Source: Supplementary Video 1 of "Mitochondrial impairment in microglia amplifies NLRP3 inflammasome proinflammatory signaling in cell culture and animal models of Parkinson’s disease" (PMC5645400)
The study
The authors expose cultured mouse microglia, the brain's resident immune cells, to two pesticides that inhibit mitochondrial complex I (rotenone and tebufenpyrad), usually after priming with the bacterial product LPS, and test what this does to mitochondria and to inflammasome signalling.

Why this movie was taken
It is the vehicle member of a set of three time-lapses (vehicle, rotenone, tebufenpyrad). Wild-type microglial cells, apparently the mouse line the authors obtained from another laboratory, were primed with LPS (in the general protocol 1 µg/mL for 3 h, then washed out) and given vehicle without pesticide. Red is MitoSox Red, a live dye that reports mitochondrial superoxide. It is a single-panel view taken on a Cytation 3 imager, with one image every hour according to the text; the file has 12 frames. No clock or scale bar is visible in the frames supplied, and the time of the first image after vehicle addition is not stated.

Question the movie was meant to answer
In primed microglia given only vehicle, does the mitochondrial superoxide signal change over the hours of imaging, and if so, how?

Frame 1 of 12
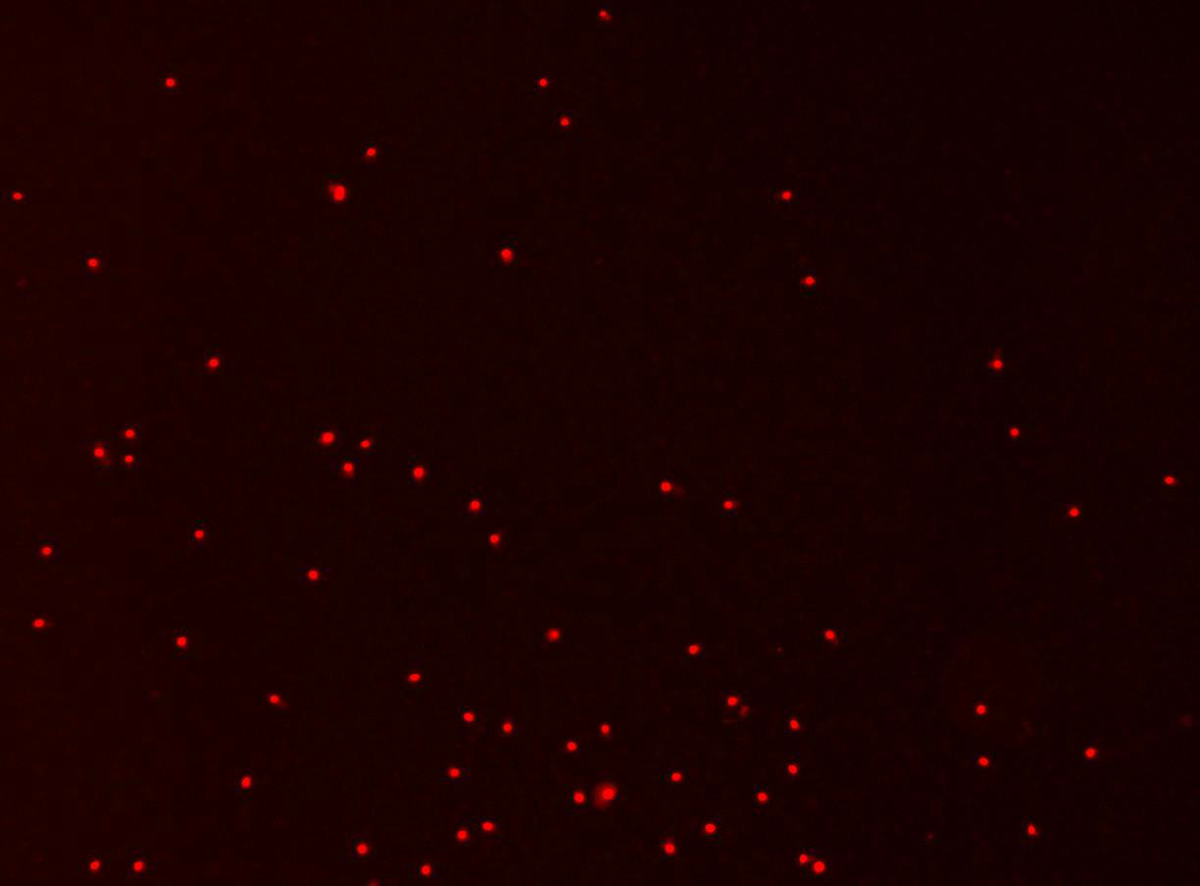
These are mouse microglia, immune cells that have been primed with LPS. In other macrophage-lineage cells, LPS acts through TLR4 and NF-κB to raise NLRP3 and pro-IL-1β, ready for a second signal. Mitochondrial superoxide has been proposed as one, but this is contested: in mouse macrophages, superoxide suppressors did not prevent NLRP3 activation by ATP (PMC9098388). Superoxide forms when electrons leak from the respiratory chain onto oxygen, and SOD2 normally clears it. Blocking complex I can increase the leak. Here the cells get only vehicle, so the movie tests how much superoxide signal primed cells build up without the inhibitor.

MitoSox is a cation drawn into mitochondria by their membrane potential. It fluoresces once oxidised, and binding DNA makes it some 20-fold brighter (PMC6278870). At the start roughly 65 scattered cells already carry strong signal. Between them only sparse, barely detectable specks rise above background, so any neighbours with low superoxide cannot yet be counted and the positive fraction is unknown.

The signal sits in compact, rounded bodies, a few with a dimmer lobe alongside, and no mitochondrial network is resolved. These are probably stressed or dying cells, in which oxidised dye has reached nuclear DNA. Living cells under strong oxidation are an alternative, because there too the dye can label nuclei. Because vehicle exposure before this image is unknown, this is a reference point and not a true zero.

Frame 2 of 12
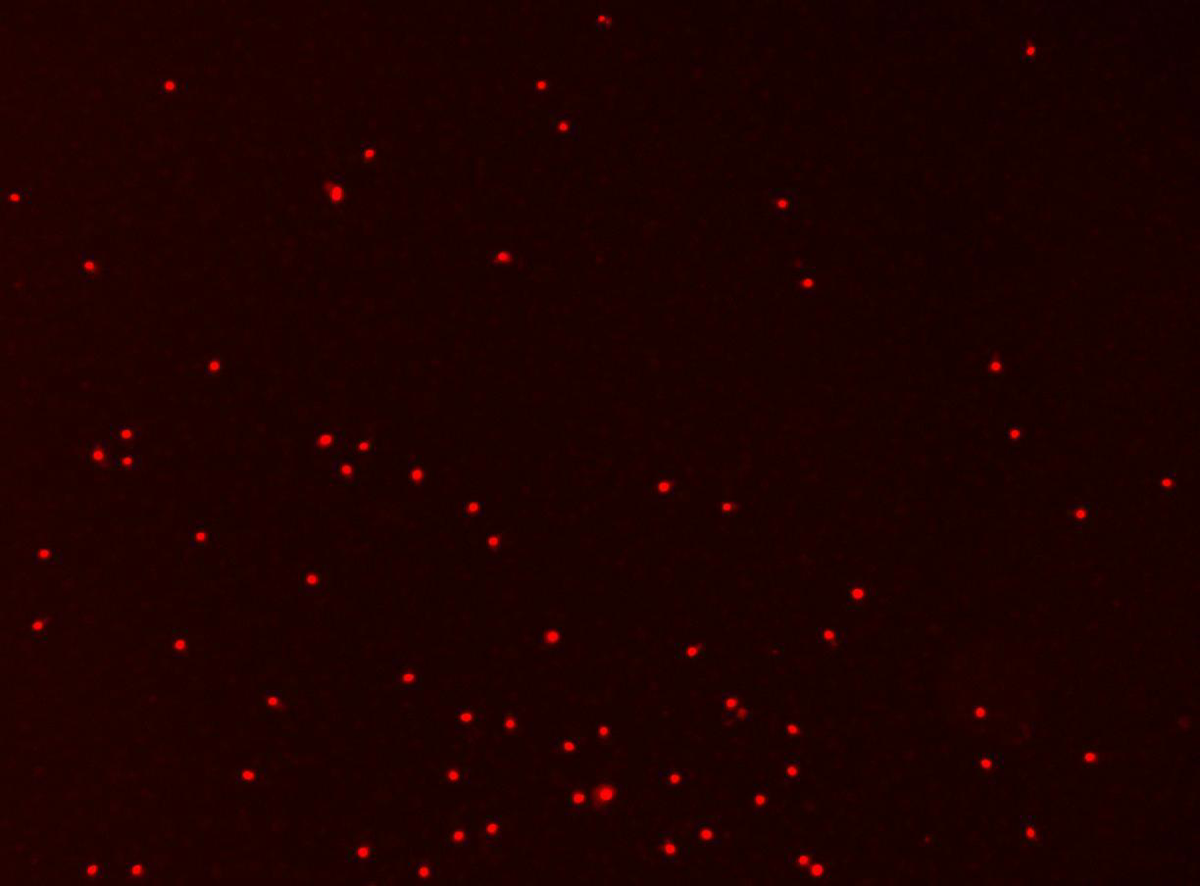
The wider microglial population begins to show itself, while strong superoxide signal spreads to only two more cells. Between the bright bodies, faint cell-sized spots become detectable across the whole field, from under 200 at the start to over 400 now. They are probably ordinary cells slowly accumulating oxidised MitoSox from their basal superoxide, although dye oxidised by other routes would look the same. Their signal is only a few per cent of that in the strong positives.

The two new strong positives appear in the lower right half and near the upper right corner. Both are already as compact and bright as their neighbours, at sites that were dark before. Each probably crossed into strong staining within the hour, as expected if failing mitochondria release oxidised dye onto nuclear DNA. An already stained, loosely attached cell that drifted in and settled would look the same.

The older positives brighten by only about 5%, together with the background, so this small rise need not be extra superoxide. Most barely move relative to one another. Living microglia in culture usually crawl, so the stillness modestly favours the stressed or dying reading. With two additions, recruitment to strong signal is too small to call a trend.

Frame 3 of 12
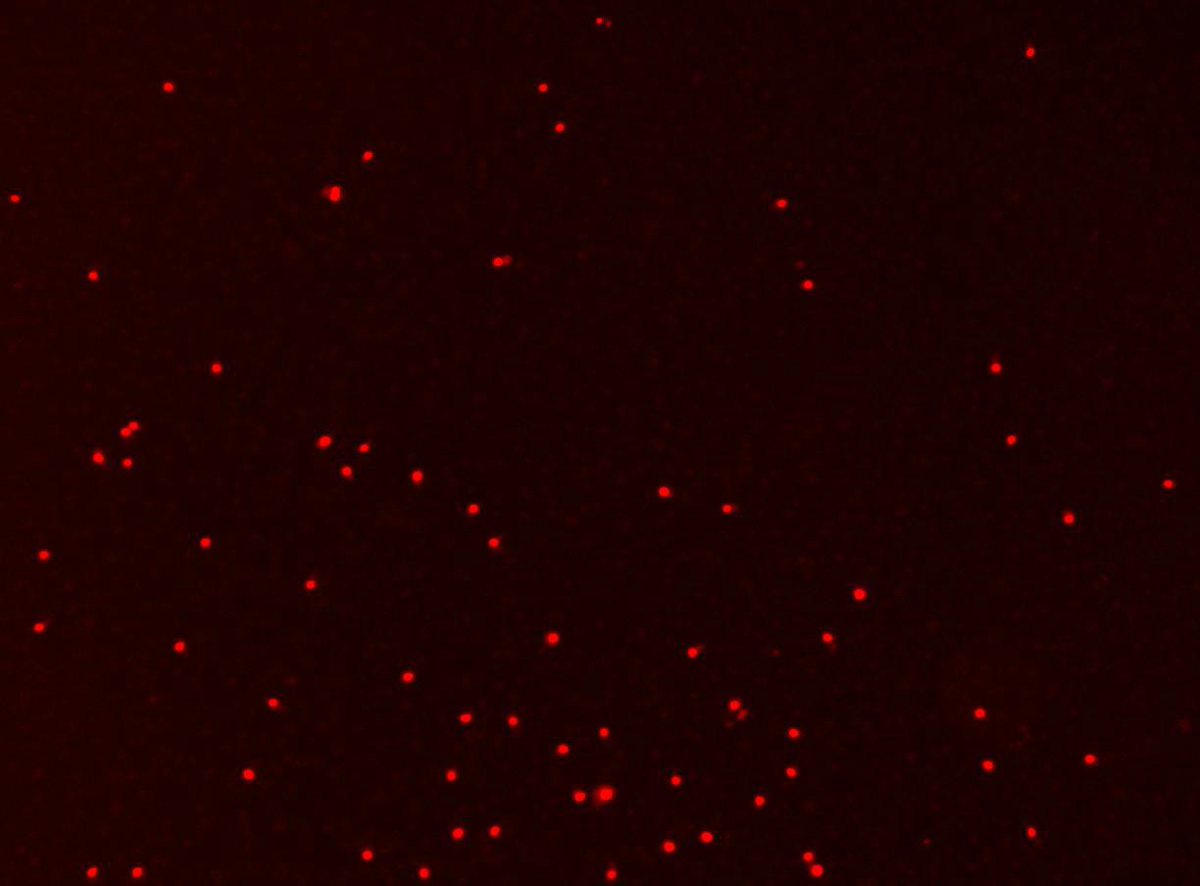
The primed population's superoxide signal creeps up in two ways: the faint cell-sized spots grow in number and contrast across the field, to nearly 700, and two more cells join the strong positives. The faint rise fits basal superoxide oxidising MitoSox cell by cell. It is far below what the strong bodies carry. The established positives brighten by a few per cent along with the background, which is weak evidence of extra production.

At the left, a second strongly stained body now touches one that was already lit. The older one keeps its size and brightness while the stained total there nearly doubles, so this is a neighbour crossing into strong staining, or a loose stained cell settling, and not one cell splitting. Another positive appears near the bottom edge, at a place already in view and dark an hour ago.

Two stained cells change form. The upper-middle one stretches into a compact body with a dimmer lobe beside it, and the one at the top edge separates into two uneven pieces. Blebbing or nuclear fragmentation would probably look like this, though rolling or a focus change could too.

A positive at the upper left and one at the far right shift by roughly a body width, by crawling or passive drift, so the stillness noted earlier is not universal.

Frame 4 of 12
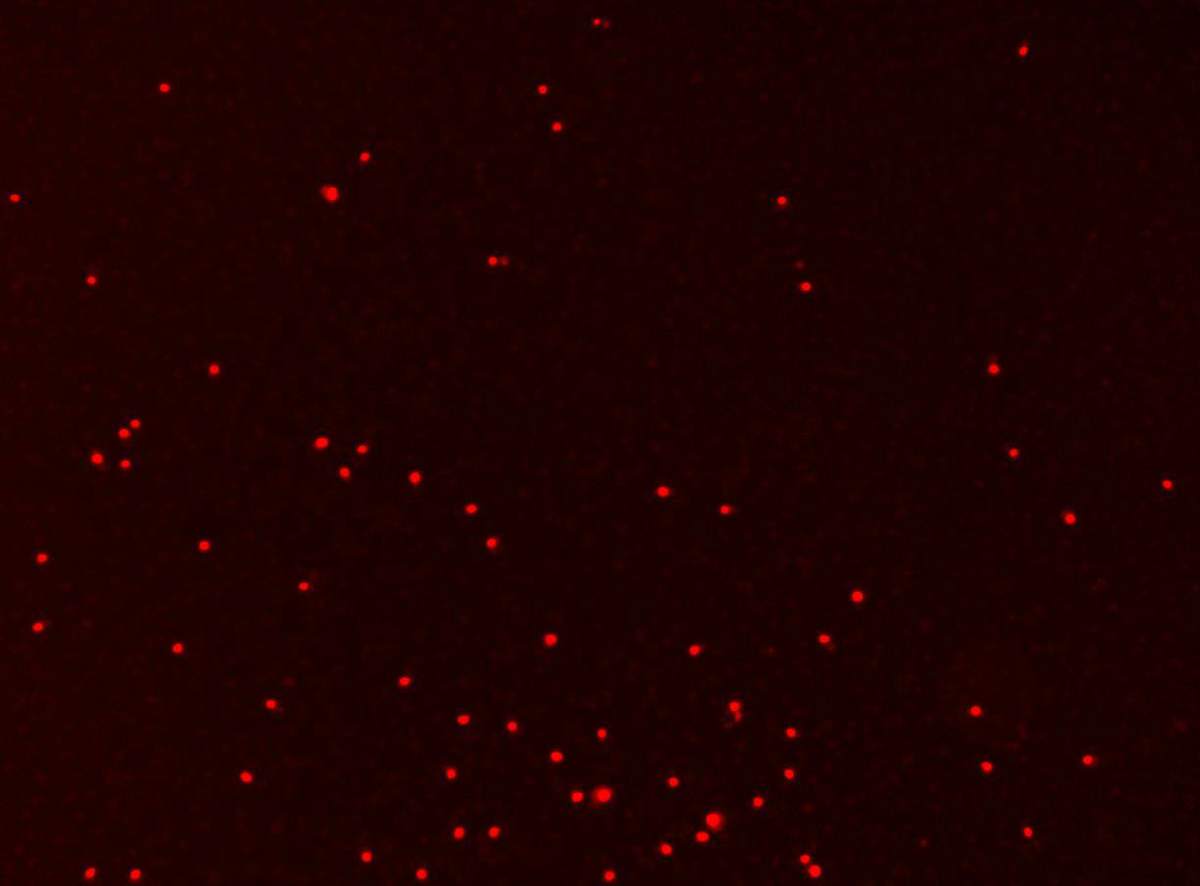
Superoxide signal under vehicle keeps rising slowly across the faint population, with some 900 cell-sized spots now above background, while one cell joins the strongly stained set and no earlier positive is lost. One faint body at the upper right, just above a bright neighbour, is a clear graded riser. It was barely detectable at the start and has strengthened each hour, as a living cell steadily oxidising MitoSox would.

The strong newcomer behaves differently: it appears near the bottom, beside an already lit neighbour, at a site that was dark an hour before. It is broader than most and resembles the two large positives seen since early on. A swollen, lysing cell whose nucleus has taken up oxidised dye would probably look like this, as would a living cell with unusually high superoxide, or a loose stained cell or clump settling there.

The touching pair at the left now has a small gap, which fits two separate bodies. A positive at the right moves by about a body width and the upper-left one goes on along the course it took last hour, while most hold their places. This could be slow crawling or slippage of poorly attached cells. The older positives show no clear further brightening, although near saturation could hide it.

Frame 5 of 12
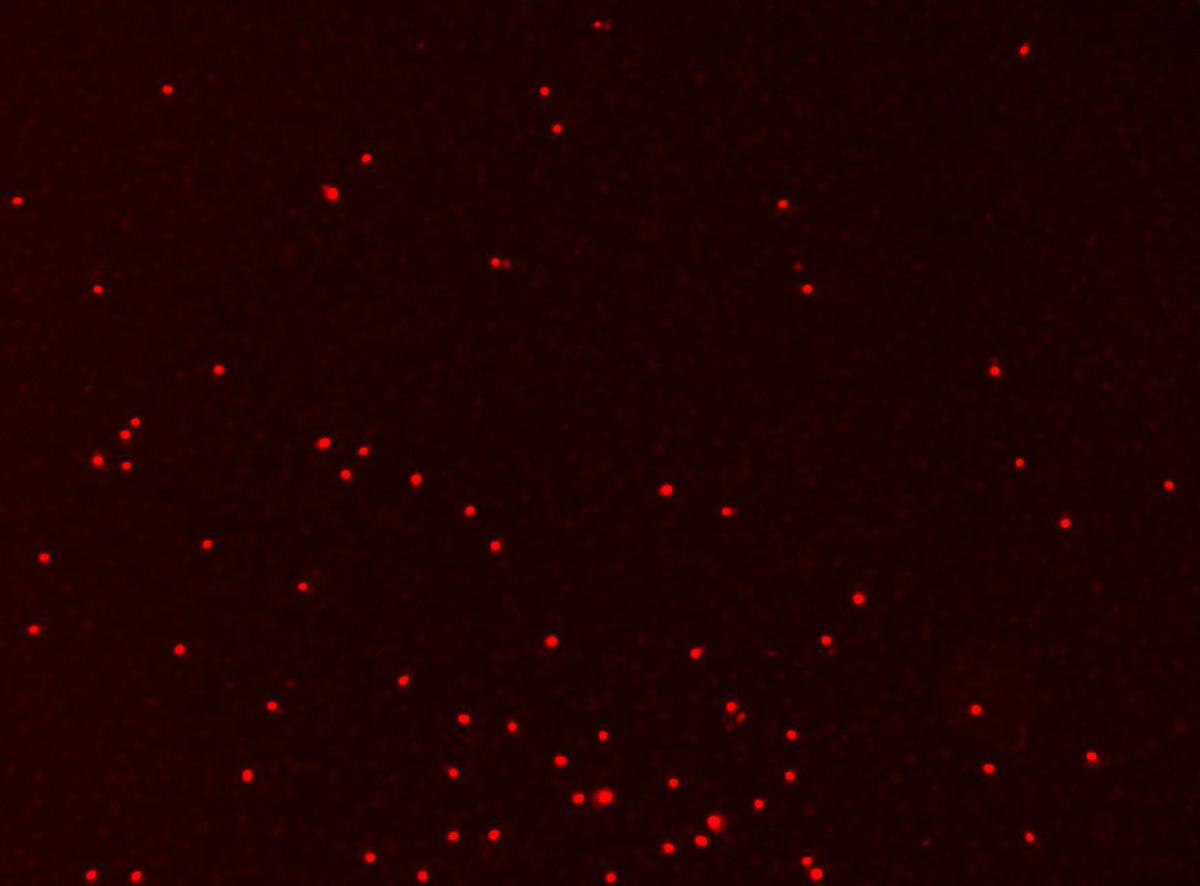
Recruitment to strong superoxide signal pauses, but the faint population keeps gaining MitoSox signal: more than 1,000 weak cell-sized spots now stand above background, against some 900 an hour ago. The graded riser at the upper right strengthens again. Primed cells under vehicle are therefore probably accumulating a little oxidised dye nearly everywhere, without the jump to strong staining. A faint speck also appears near the top, left of centre, too weak to count as a strong positive. All the established positives persist.

In one stained cell of the lower right half, the dimmer lobe that lay against the bright body an hour ago is again apart across a thin dark gap, with a fainter fragment still beside it. The lobe was about this far away in the first two frames too, so this is a return and not a first shedding. A tethered bleb, a nuclear fragment or adjacent debris would fit.

Two positives, one at the upper left and one at the right, each travel on in the direction they were already taking, by well over half a body width. Such persistence is more than random jitter. It could be a living, crawling cell, a stained body carried by an unseen neighbour, or steady sliding.

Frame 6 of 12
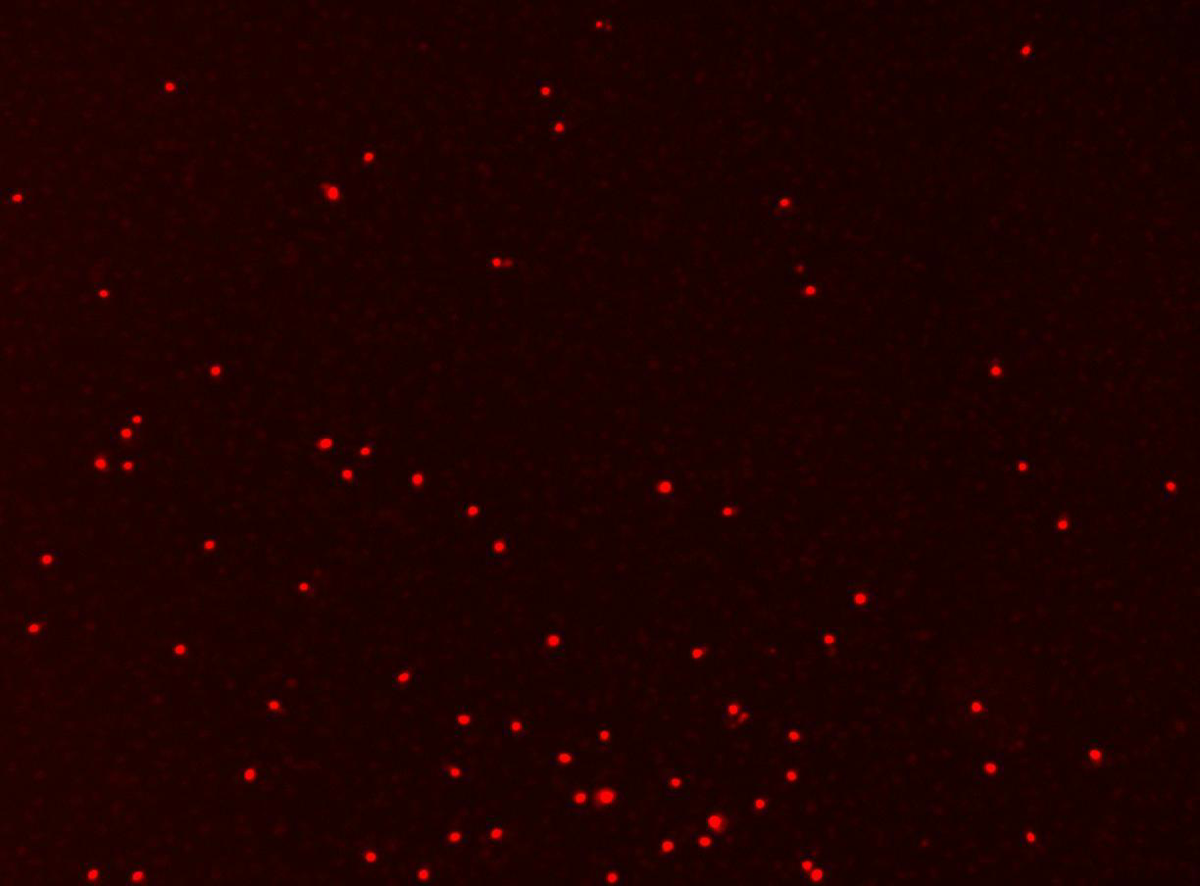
The vehicle-treated microglia continue a slow, field-wide gain in superoxide signal: the weak cell-sized spots again become slightly more numerous and contrasted. For a second interval no cell newly crosses into strong signal and none is lost. So far vehicle has set off neither a wave of strong staining nor acceleration in the faint cells. The faint speck near the top dims by about a third but remains, so it may still be a weakly positive cell. The persistence of the strong bodies says little about ongoing production, because oxidised MitoSox bound to DNA would probably stay bright after superoxide generation had stopped.

In the fragmenting cell of the lower right half, the dimmer lobe lies slightly closer to the bright body and the gap has narrowed. This further suggests that the lobe is tethered or simply lying nearby.

The travelling positive at the upper left advances by another half body width and the one at the right by less, both on their earlier courses. They are slowing but still directed, which favours individual crawling or carriage over random slipping, although a sliding body could do the same.

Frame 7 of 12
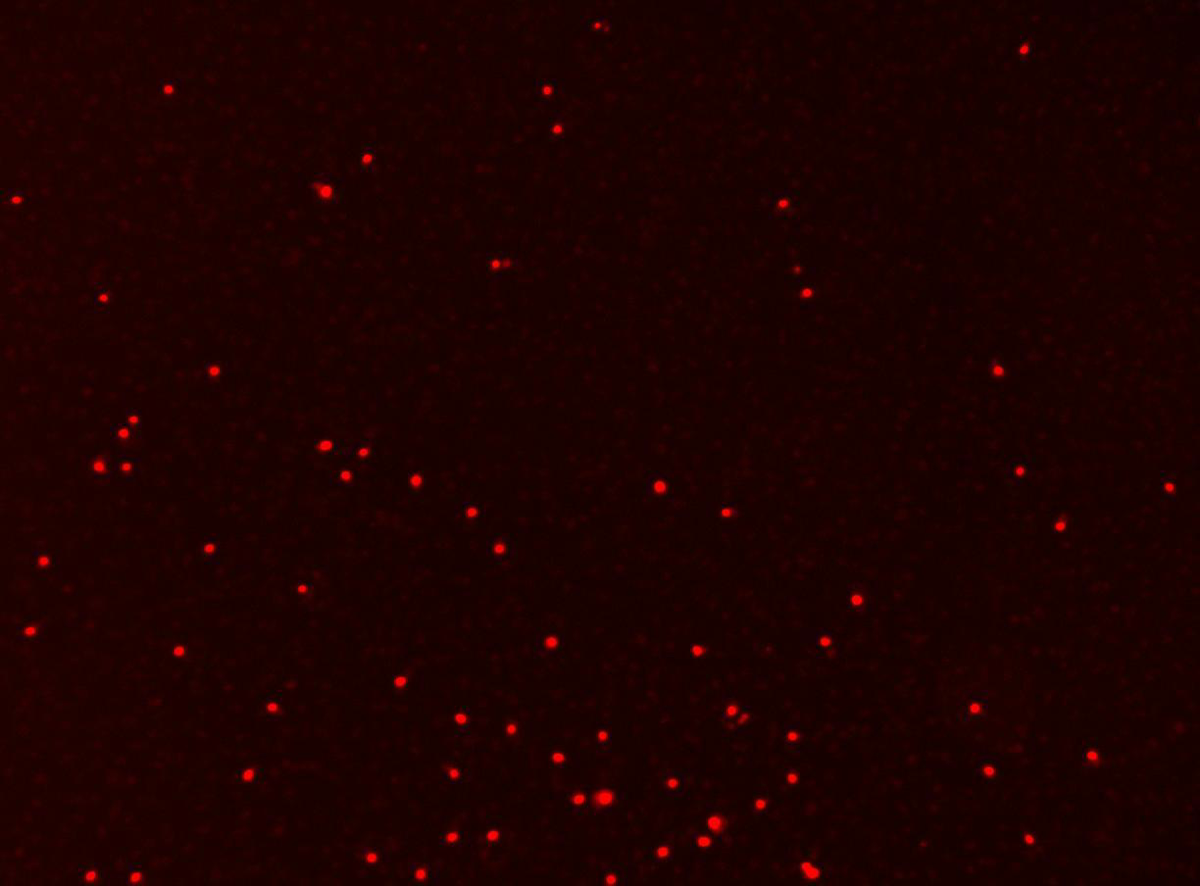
Strong superoxide signal remains on a plateau, with no cell newly crossing into it for a third interval and none lost, while the faint population edges up again. About 1,200 weak cell-sized spots are now above background. They still carry only a few per cent of the signal in the bright bodies, so vehicle after LPS priming gives a slow basal rise in many cells and no abrupt change.

The clearest local event is at the bottom edge, right of centre, where two neighbouring positives close the space between their centres and now overlap as one elongated body. Two poorly attached cells slipping together would probably look like this. Microglia do engulf dying cells, but a single contact without visible cell outlines cannot show that.

In the fragmenting cell of the lower right half, the dimmer lobe sits slightly farther off again. This back-and-forth fits a loose or tethered fragment better than steady shedding.

The two travelling positives, at the upper left and right, make only short further steps. Each has now gone nearly three body widths from its starting place along a mostly steady course. Most other positives only jitter, though the large upper-left one shifts by nearly half a body width.

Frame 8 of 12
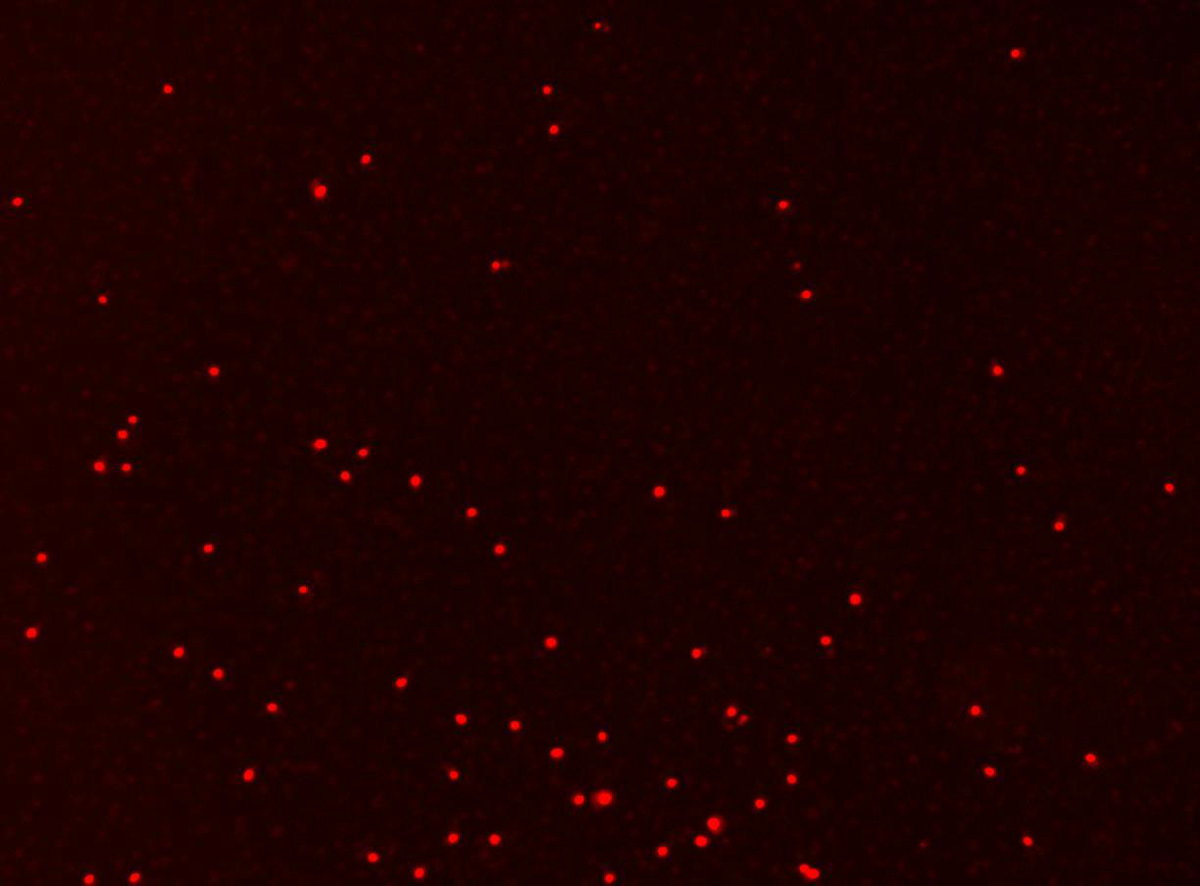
One more microglial cell joins the strongly stained set after three intervals without recruitment, while the faint superoxide signal of the wider population goes on rising gradually. The newcomer lies in the lower left, between two positives that hold their places. Its site showed nothing beyond the faint field an hour earlier, yet it is already as compact and bright as they are. This jump contrasts with the graded gain of the weak cells. Its mitochondria may have failed and let oxidised MitoSox reach nuclear DNA within the hour, or a stained, loose cell may have settled there. Every earlier positive persists, so strong recruitment is still sporadic and not accelerating.

The pair at the bottom edge shows two distinguishable lobes, but the bodies still overlap and remain closer than before they met. This supports two separate cells lying in contact. Neither engulfment nor simple slippage can be told from it.

The positive near the upper right corner moves by most of a body width and the large upper-left one by more than half. The two long-distance travellers have almost stopped.

